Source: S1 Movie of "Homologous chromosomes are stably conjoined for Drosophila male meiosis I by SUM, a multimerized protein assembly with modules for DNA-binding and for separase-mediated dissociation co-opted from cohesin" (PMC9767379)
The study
Drosophila males pair homologous chromosomes into bivalents for the first meiotic division (M I) without crossovers, using the proteins SNM, UNO and MNM instead. The authors study how these proteins interact with each other and with DNA, and test altered versions of UNO in living spermatocytes.

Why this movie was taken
It tests UNO-chm, a version in which six positively charged residues of the C-terminal helix are changed to alanine or glutamic acid. The spermatocyte is from a uno null mutant, so it has no normal UNO; UNO-chm-EGFP is driven in spermatocytes by bam-GAL4 (EGFP, green). His2Av-mRFP marks chromosomes (shown magenta). Cysts released from dissected testes were imaged on a spinning disk confocal. Single panel; each frame is a maximum intensity projection of a z-stack, 45 s apart, clock 0:00:00 to 0:53:15 (h:min:s). Scale bar 2 µm. Red display settings were adjusted over time, so magenta brightness is not comparable between frames.

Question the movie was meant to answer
How do the chromosomes and the UNO-chm-EGFP signal behave during M I when this is the only UNO present?

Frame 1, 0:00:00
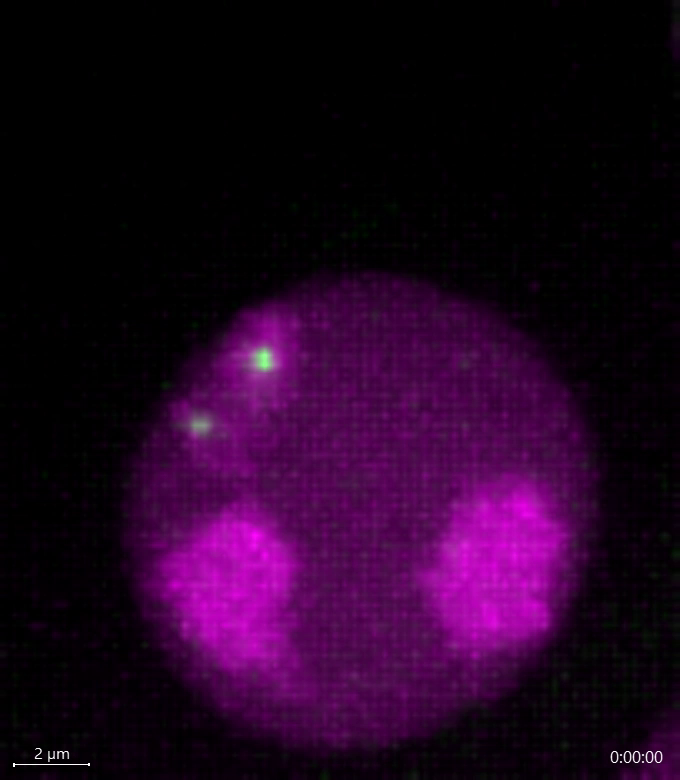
This is the nucleus of a primary spermatocyte late in meiotic prophase, before M I. Fly males make no crossovers, so SNM, UNO and MNM must hold homologs together until spindle fibres pull partners toward opposite poles. From other work, normal UNO concentrates in a strong focus on the X-Y pair, where the nucleolar rDNA repeats pair, with weaker spots on autosomes, and separase cleaves UNO at anaphase I onset to release homologs. The movie asks whether UNO-chm, lacking positive charges that might help its helix contact DNA, can still conjoin homologs. If not, single chromosomes (univalents) should appear before anaphase.

For now the nucleus is intact: the soluble His2Av-mRFP pool fills a sphere about 12 µm across and stops sharply at its edge. Chromatin is still loosely packed in territories against the nuclear periphery. The two large ones are probably the chromosome 2 and 3 pairs. UNO-chm-EGFP is gathered in two unequal foci about 2.4 µm apart, within fainter chromatin that is probably the sex chromosome region. So the mutant protein can still accumulate locally, without clear foci on the large territories. The two foci might mark separated X and Y, or two sites in one nucleolar region; chromatin this diffuse cannot yet show whether homologs are joined.

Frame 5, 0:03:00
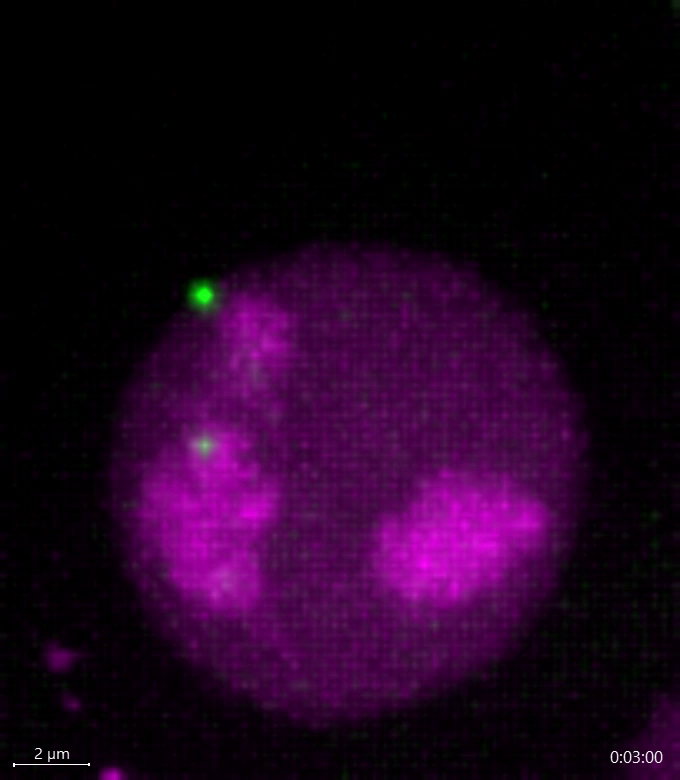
The brightest UNO-chm-EGFP focus is leaving the chromatin it seemed to sit on. It slides off the faint, probably sex-chromosomal patch toward the nuclear envelope, and by 0:03:00 lies right at the nuclear edge with no His2Av signal resolved under it, while the patch stays behind. The weaker focus stays near the neighbouring large territory, so the two are now about 4 µm apart. This weakens the earlier idea that the pair of foci marks X and Y: the bright one is probably a protein cluster bound loosely or not at all to DNA, as expected if the lost charges help UNO grip DNA. A thin chromatin segment too dim to detect remains possible.

The nucleus keeps its size and sharp His2Av boundary, so the envelope still retains the soluble histone. The large territories are reshaping and one looks more compact, probably early condensation, though rotation contributes. Homolog pairing still cannot be judged.

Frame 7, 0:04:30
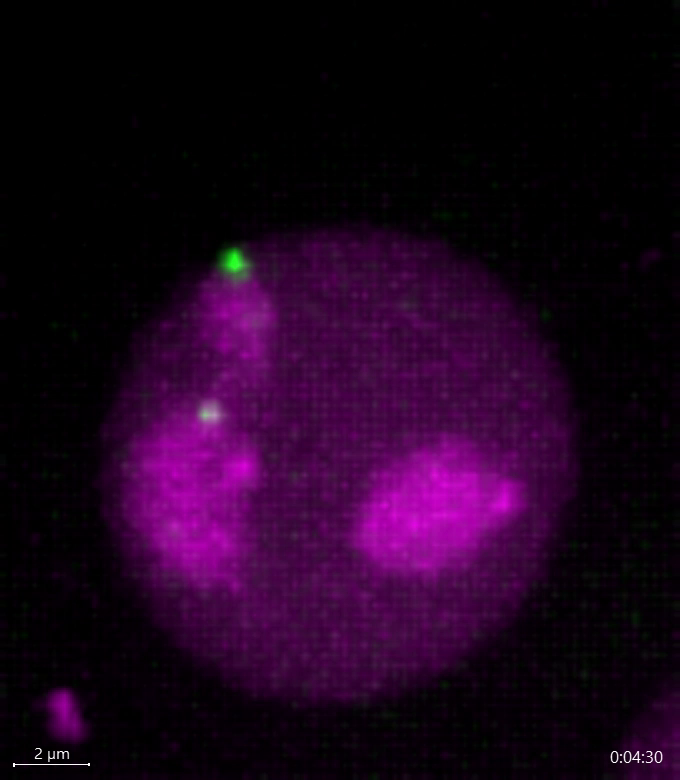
The brightest UNO-chm-EGFP focus is mobile along the nuclear envelope but has not left the chromatin for good. Relative to the nucleus it moves about 1 µm along the edge and the faint, probably sex-chromosomal patch shifts slightly the other way, so by 0:04:30 the focus caps the patch's outer tip. My earlier reading that it was leaving its chromatin was therefore too strong: a loose or flexible tether to the patch, perhaps through a thin rDNA-bearing segment, fits as well as a free protein cluster resting against it, and a projection cannot prove contact.

The weaker focus now overlaps His2Av signal at the end of the neighbouring large territory, where faint chromatin reaches toward the patch. The foci remain about 4 µm apart, so separated X and Y sites are possible again.

Small dense knobs stand out on both large territories, probably compacting heterochromatin, but condensation is slight. The sharp His2Av boundary shows the nucleus still retains its soluble histone, and pairing remains unreadable.

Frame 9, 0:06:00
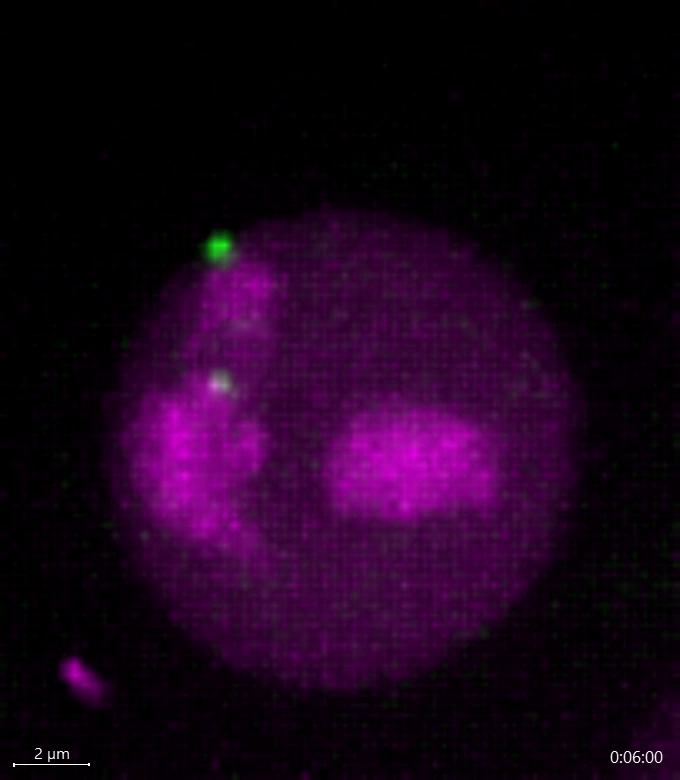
The chromosome territories are shifting within an intact nucleus, and both UNO-chm-EGFP foci stay associated with the same faint, probably sex-chromosomal chromatin. The weaker focus swings about 1 µm away from the neighbouring large territory to the patch's inner end at 0:05:15, then overlaps the territory again by 0:06:00. Its overlap with that territory is therefore probably projection or passing contact, and it more likely belongs to the patch. The bright focus still caps the outer end, at the nuclear edge. Foci at opposite ends of one stretch of chromatin, now about 3.5 µm apart, could mark separate X and Y sites or two sites on an extended X-Y pair.

The other large territory drifts about 1 µm inward in projection and its dense knob is no longer distinct, so that knob is weak evidence for compaction; rotation may have hidden it. Soluble His2Av remains sharply confined, so the nucleus has not opened, and pairing is still unreadable.

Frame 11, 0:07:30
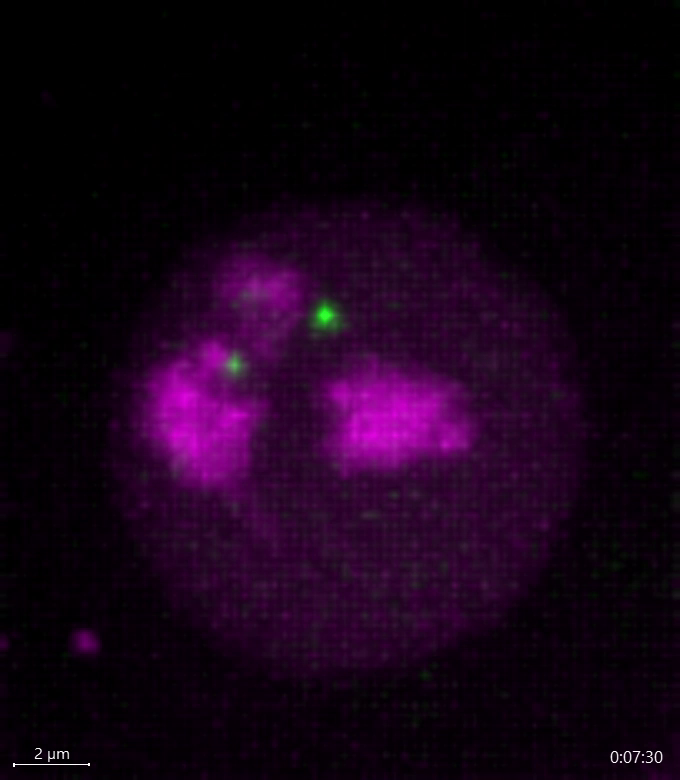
The bright UNO-chm-EGFP focus is moving independently of the chromatin around it. It slides about 1.4 µm along the nuclear edge by 0:06:45, still at the patch's outer tip, then shifts about 2.6 µm in the next 45 s. It ends over nucleoplasm beside the faint, probably sex-chromosomal patch, with no His2Av resolved under it. That patch and both large territories shift only about 1 µm or less, so whole-nucleus rotation is an unlikely full explanation. The focus may have moved inward, or along the envelope above or below the projection plane. This again favours a loosely tethered or DNA-free protein cluster, though a thin rDNA-bearing strand could be undetectable. The weaker focus stays at the junction of patch and neighbouring territory, so it is probably better anchored.

The nucleus is beginning to open for M I. Nucleoplasmic His2Av falls by about 30% between 0:06:00 and 0:07:30 while the chromatin stays equally bright and the cytoplasm starts to brighten, so soluble histone is leaking out rather than merely being displayed dimmer. In other fly spermatocytes the sudden loss of this pool marks nuclear envelope breakdown [PMC5957430]. The boundary can still be traced. Both large territories look smaller and more sharply bounded, probably early condensation. Pairing is still unreadable.

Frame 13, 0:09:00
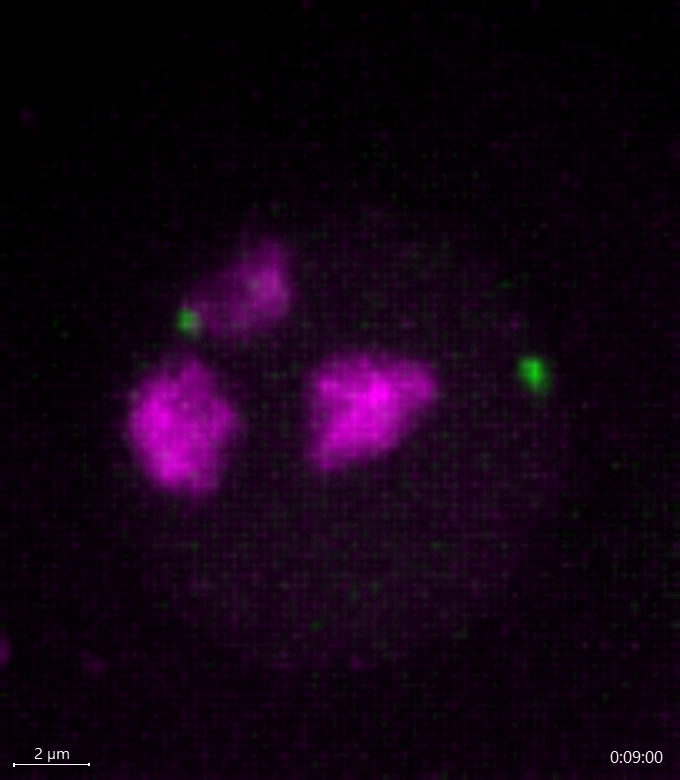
The bright UNO-chm-EGFP focus has travelled clear of the chromatin it was near. It covers about 4.7 µm in the first 45 s and about 1.7 µm in the next, ending near the opposite nuclear edge, nearly 8 µm from the centre of the faint, probably sex-chromosomal patch and 2.7 µm from the nearest chromatin, while the chromatin territories shift much less. No His2Av is resolved under the focus at either position, so a DNA-free protein cluster is now the best reading. Diffusion or pulling along the envelope could move it; a very thin DNA strand remains possible.

The weaker focus stays at the patch's end as a gap opens between it and the neighbouring large territory. This supports its belonging to the patch, not to the junction I suggested earlier.

The large territories have smoother, more compact outlines, consistent with condensation. Soluble His2Av continues to leave the nucleus: the nucleoplasm loses about another 40% while the chromatin does not dim and the cytoplasm keeps brightening, so the envelope is now permeable. The boundary is faint by 0:09:00 but still there. Pairing remains unreadable.

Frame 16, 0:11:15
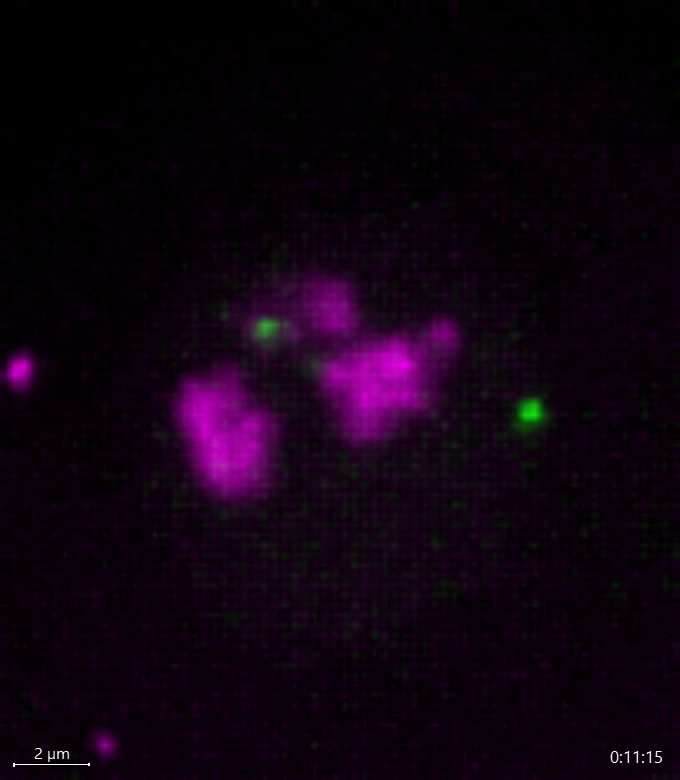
The nucleus is open for M I, and the chromosomes are gathering inward from its periphery. By 0:11:15 most soluble His2Av has escaped, leaving only a faint disc where the nucleus was; a disc can linger because fly spermatocytes open their envelope at the poles and keep its sides through M I [PMC5957430]. Mostly in the last 45 s, the faint, probably sex-chromosomal patch swings to within about 2.5 µm of the central large territory, and the two large territories draw slightly closer. Release from the envelope or first microtubule contacts could cause this; in other spermatocytes microtubules enter the nucleus three to five minutes after it opens [PMC5957430], which would fit. Rotation remains possible.

The weaker UNO-chm-EGFP focus travels with the patch, strengthening the case that it is chromatin-bound. The bright focus instead zigzags 3 to 4.6 µm per interval, touching the central territory's edge in projection at 0:09:45 and then leaving. Such reversals favour a drifting DNA-free cluster over steady pulling along the envelope.

A small knob now projects from the central territory, perhaps a chromosome arm or the tiny chromosome 4. No univalents are distinguishable yet.

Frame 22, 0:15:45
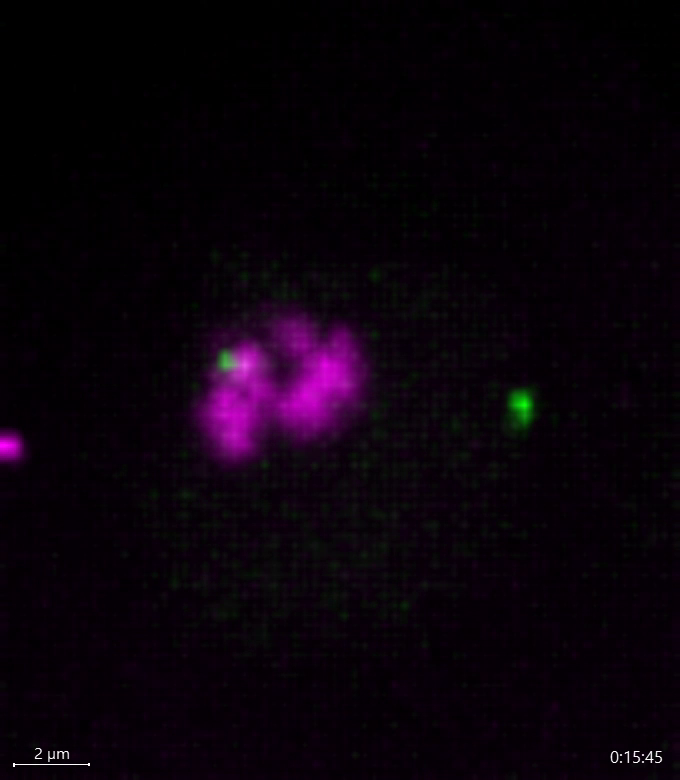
The chromosomes are condensing and gathering into one group, as expected while the spindle forms in prometaphase. The two large territories close progressively from about 4.3 to 2.2 µm apart in projection, and with the faint patch they now fill an area barely 5 µm across. Microtubule capture probably drives this, but the spindle is unlabelled.

The outer territory resolves into two lobes about 1.6 µm apart, with a small knob beside them, by 0:14:15–0:15:00. These could be separating homologs or simply chromosome arms of one bivalent; they are less distinct by 0:15:45, so univalents are still not established. The central territory's knob is drawn into its elongated mass.

The weaker UNO-chm-EGFP focus swings from beside the patch to the outer territory's end and now partly overlaps chromatin there. My view that it belongs to the patch is thus less secure; it may mark one sex chromosome on a flexible link. The bright focus still jumps 1–4 µm per interval, clear of resolved chromatin, supporting a DNA-free cluster.

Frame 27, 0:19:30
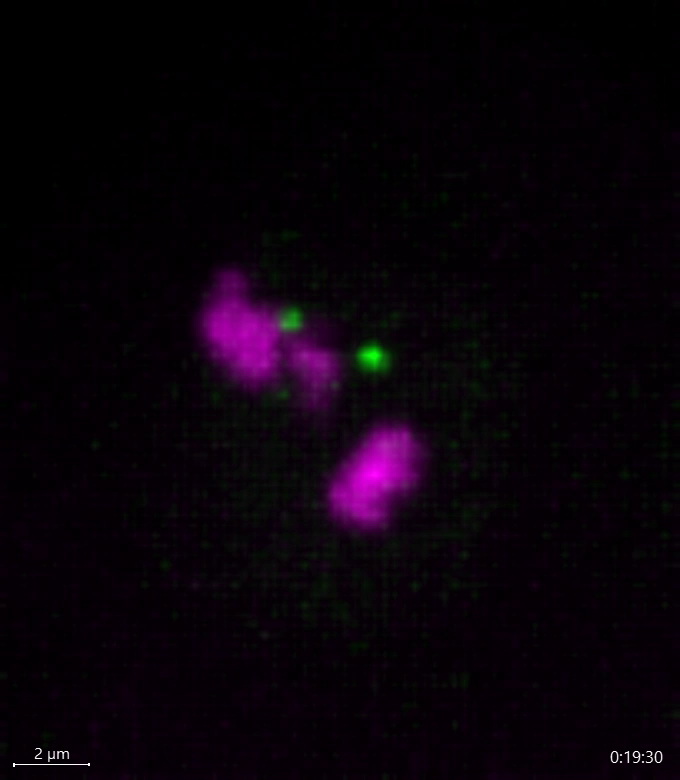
Prometaphase chromosomes are now moving vigorously, and the tight grouping I described earlier was only temporary. The two large masses overlap almost completely in projection at 0:17:15, separate by 0:18:00, and are about 5 µm apart by 0:19:30. In other fly spermatocytes, bivalents jump about like this as microtubules capture and reorient them, starting about five minutes after the nucleus opens [PMC5957430], so changing spindle attachments probably drive it. Each mass stays compact rather than breaking into two, so no autosomal univalents are evident, though the overlap prevents certain tracking of which mass is which, or proof that each is a bivalent.

The weaker UNO-chm-EGFP focus stays at or on chromatin throughout, ending between one large mass and the faint patch, so its partner remains ambiguous. The bright focus returns in 1–4 µm steps to about 1.5 µm from the patch, still without resolved His2Av beneath it; this remains most like a DNA-free cluster.

A small His2Av dot far from the group, last seen at 0:17:15, lies outside the former nuclear boundary. Similar specks lay out there while the envelope was intact, so it is probably debris or neighbouring-cell chromatin rather than one of this cell's chromosomes.

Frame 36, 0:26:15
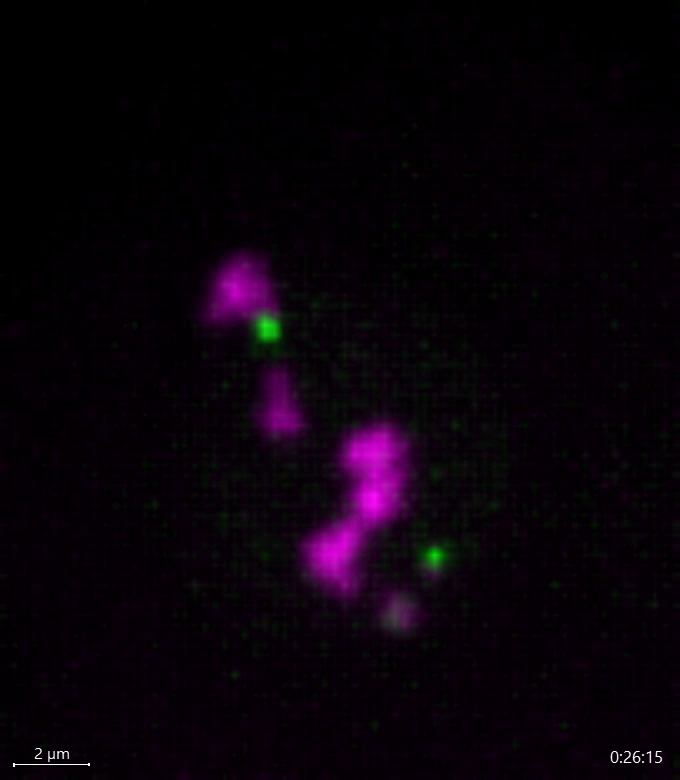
At least one autosomal bivalent has probably come apart, so univalents are now likely. One large mass resolves into two lobes about 1.8 µm apart by 0:22:30–0:24:00, and a clear gap separates them at 0:24:45. By 0:25:30 only a single lobe-sized mass remains there, while the other large group has become a three-lobed chain that has grown by about 2.2 µm², just the area lost from beside the patch. The second lobe has therefore probably crossed about 3 µm into that group, though the transfer itself was not caught. One unit facing three looks unlike the even separation of anaphase and favours failed conjunction, with loose homologs pulled independently by the spindle. My earlier view of compact, intact masses no longer holds.

The patch is drawn into a thin tail toward the weaker UNO-chm-EGFP focus at 0:21:00. That focus is later about 5.7 µm from the patch, with a trace of His2Av beneath it, perhaps a separated sex chromosome or chromosome 4. The bright focus overlaps the isolated mass at 0:25:30 but lies at its edge 45 s later, so stable binding is unproven. A different small His2Av dot, carrying faint UNO-chm-EGFP, appears within the spindle region beyond the large group from 0:24:00. It may be chromosome 4, where weak dots of a non-cleavable UNO have been seen in other work [PMC7529252].

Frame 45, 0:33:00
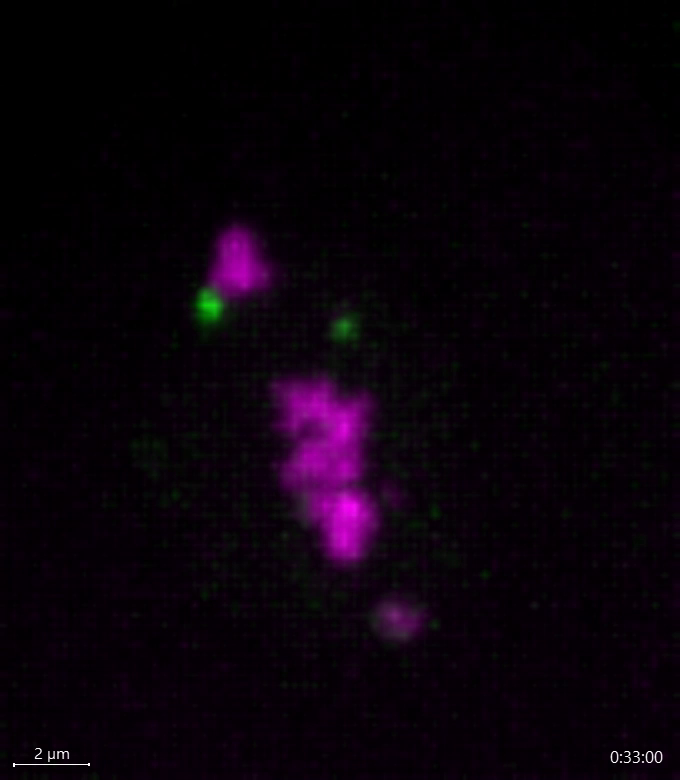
The spindle is probably still in prometaphase, pulling loose chromosomes around one by one. The isolated mass barely moves and the EGFP-bearing dot stays about 10 µm from it, as if near opposite spindle poles, though neither poles nor kinetochores are labelled. Between them the chromatin keeps regrouping. At 0:29:15 one bright lobe jumps about 3.5 µm out of the central group to the isolated mass, and 45 s later a lobe is back in the group, while the faint patch crosses to the dot's side. By 0:30:45 a brighter lobe joins the patch and stretches to the dot, and by 0:33:00 it is back against the central group. Repeated excursions and returns of single lobes fit univalents changing attachments better than homologs pulled together across a plate, strengthening the case for failed conjunction, although overlap prevents counting units.

The bright UNO-chm-EGFP focus coincides with a central lobe at 0:30:00 but is about 3 µm away 45 s later, again arguing against stable chromatin binding. The weaker focus behaves differently: it shifts about 6 µm between 0:31:30 and 0:33:00, yet a very faint His2Av speck lies within about 0.4 µm of it from 0:30:00 onward. No such speck follows the much brighter focus, so bleed-through is not the reason. The weaker focus is probably riding on a tiny chromosome, perhaps chromosome 4.

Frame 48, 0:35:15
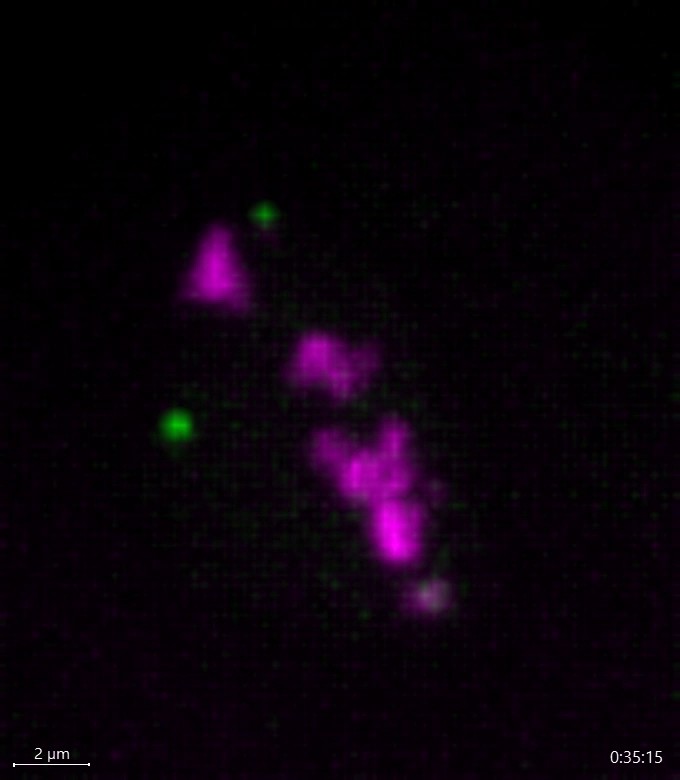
The chromosomes are spreading out along the presumed spindle axis instead of aligning on a plate. The upper lobe of the central group pulls away gradually, and by 0:35:15 a clear gap separates it from the rest. Chromatin is now strung unevenly along about 10 µm between the isolated mass and the distant dot. This further supports univalents attached independently, although overlap prevents a count and early anaphase cannot be ruled out; the isolated mass has barely moved.

That mass has become a wedge with its tip facing outward. This is probably a centromere pulled poleward with the arms trailing, as expected of a metacentric univalent.

The bright UNO-chm-EGFP focus moves 1.6–2.7 µm per interval and ends clear of all resolved chromatin, again like a DNA-free cluster. The weaker focus settles near the wedge's outer tip, with at most a trace of His2Av nearby. The distant dot carries faint EGFP as well as His2Av, so some mutant protein may remain on a small chromosome, perhaps chromosome 4.

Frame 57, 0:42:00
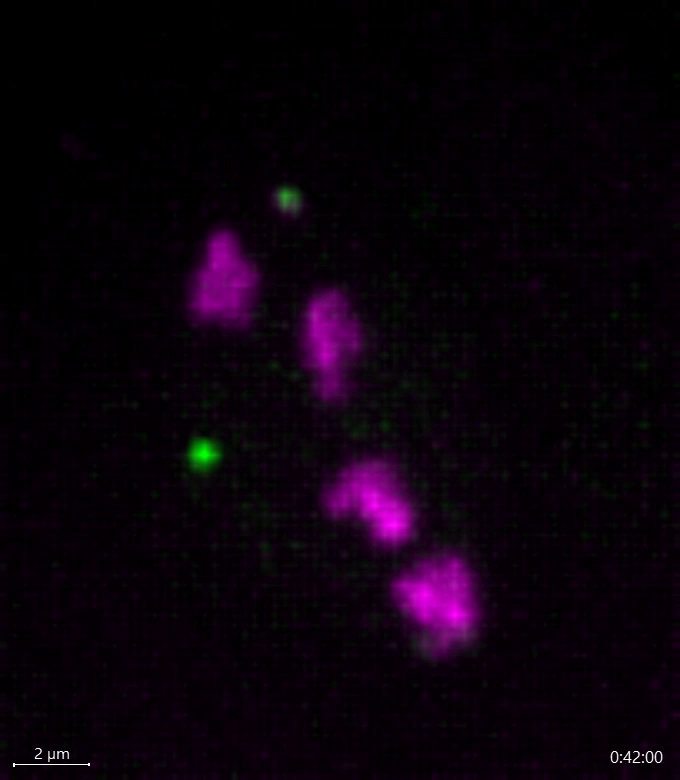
The chromosomes are sorting into separate single units along the presumed spindle axis, further evidence that UNO-chm has not kept autosomal homologs joined. The central group breaks up stepwise. A small lobe lags behind, separate from all other chromatin, from 0:36:00 to 0:38:15, then swings back beside the middle mass by 0:39:00, while the brightest mass separates and drifts about 2 µm outward to meet the EGFP-bearing dot. The upper lobe lengthens toward the wedge's pole, and the wedge stays put. Two large masses now lie toward each pole, but this slow, unsynchronised spreading, with a lobe reversing, fits independently attached univalents better than a coordinated anaphase I. In other spermatocytes lacking UNO, univalents likewise settle near the poles before anaphase begins [PMC7529252].

The weaker UNO-chm-EGFP focus keeps its small His2Av spot, which becomes clearer from 0:39:45 and coincides with the focus by 0:42:00, supporting a tiny chromosome beneath it. It and the opposite dot could be separated chromosome 4 homologs. The bright focus brushes the wedge and upper lobe in passing but stays free of resolved chromatin. Persisting foci give no sign of separase cleavage.

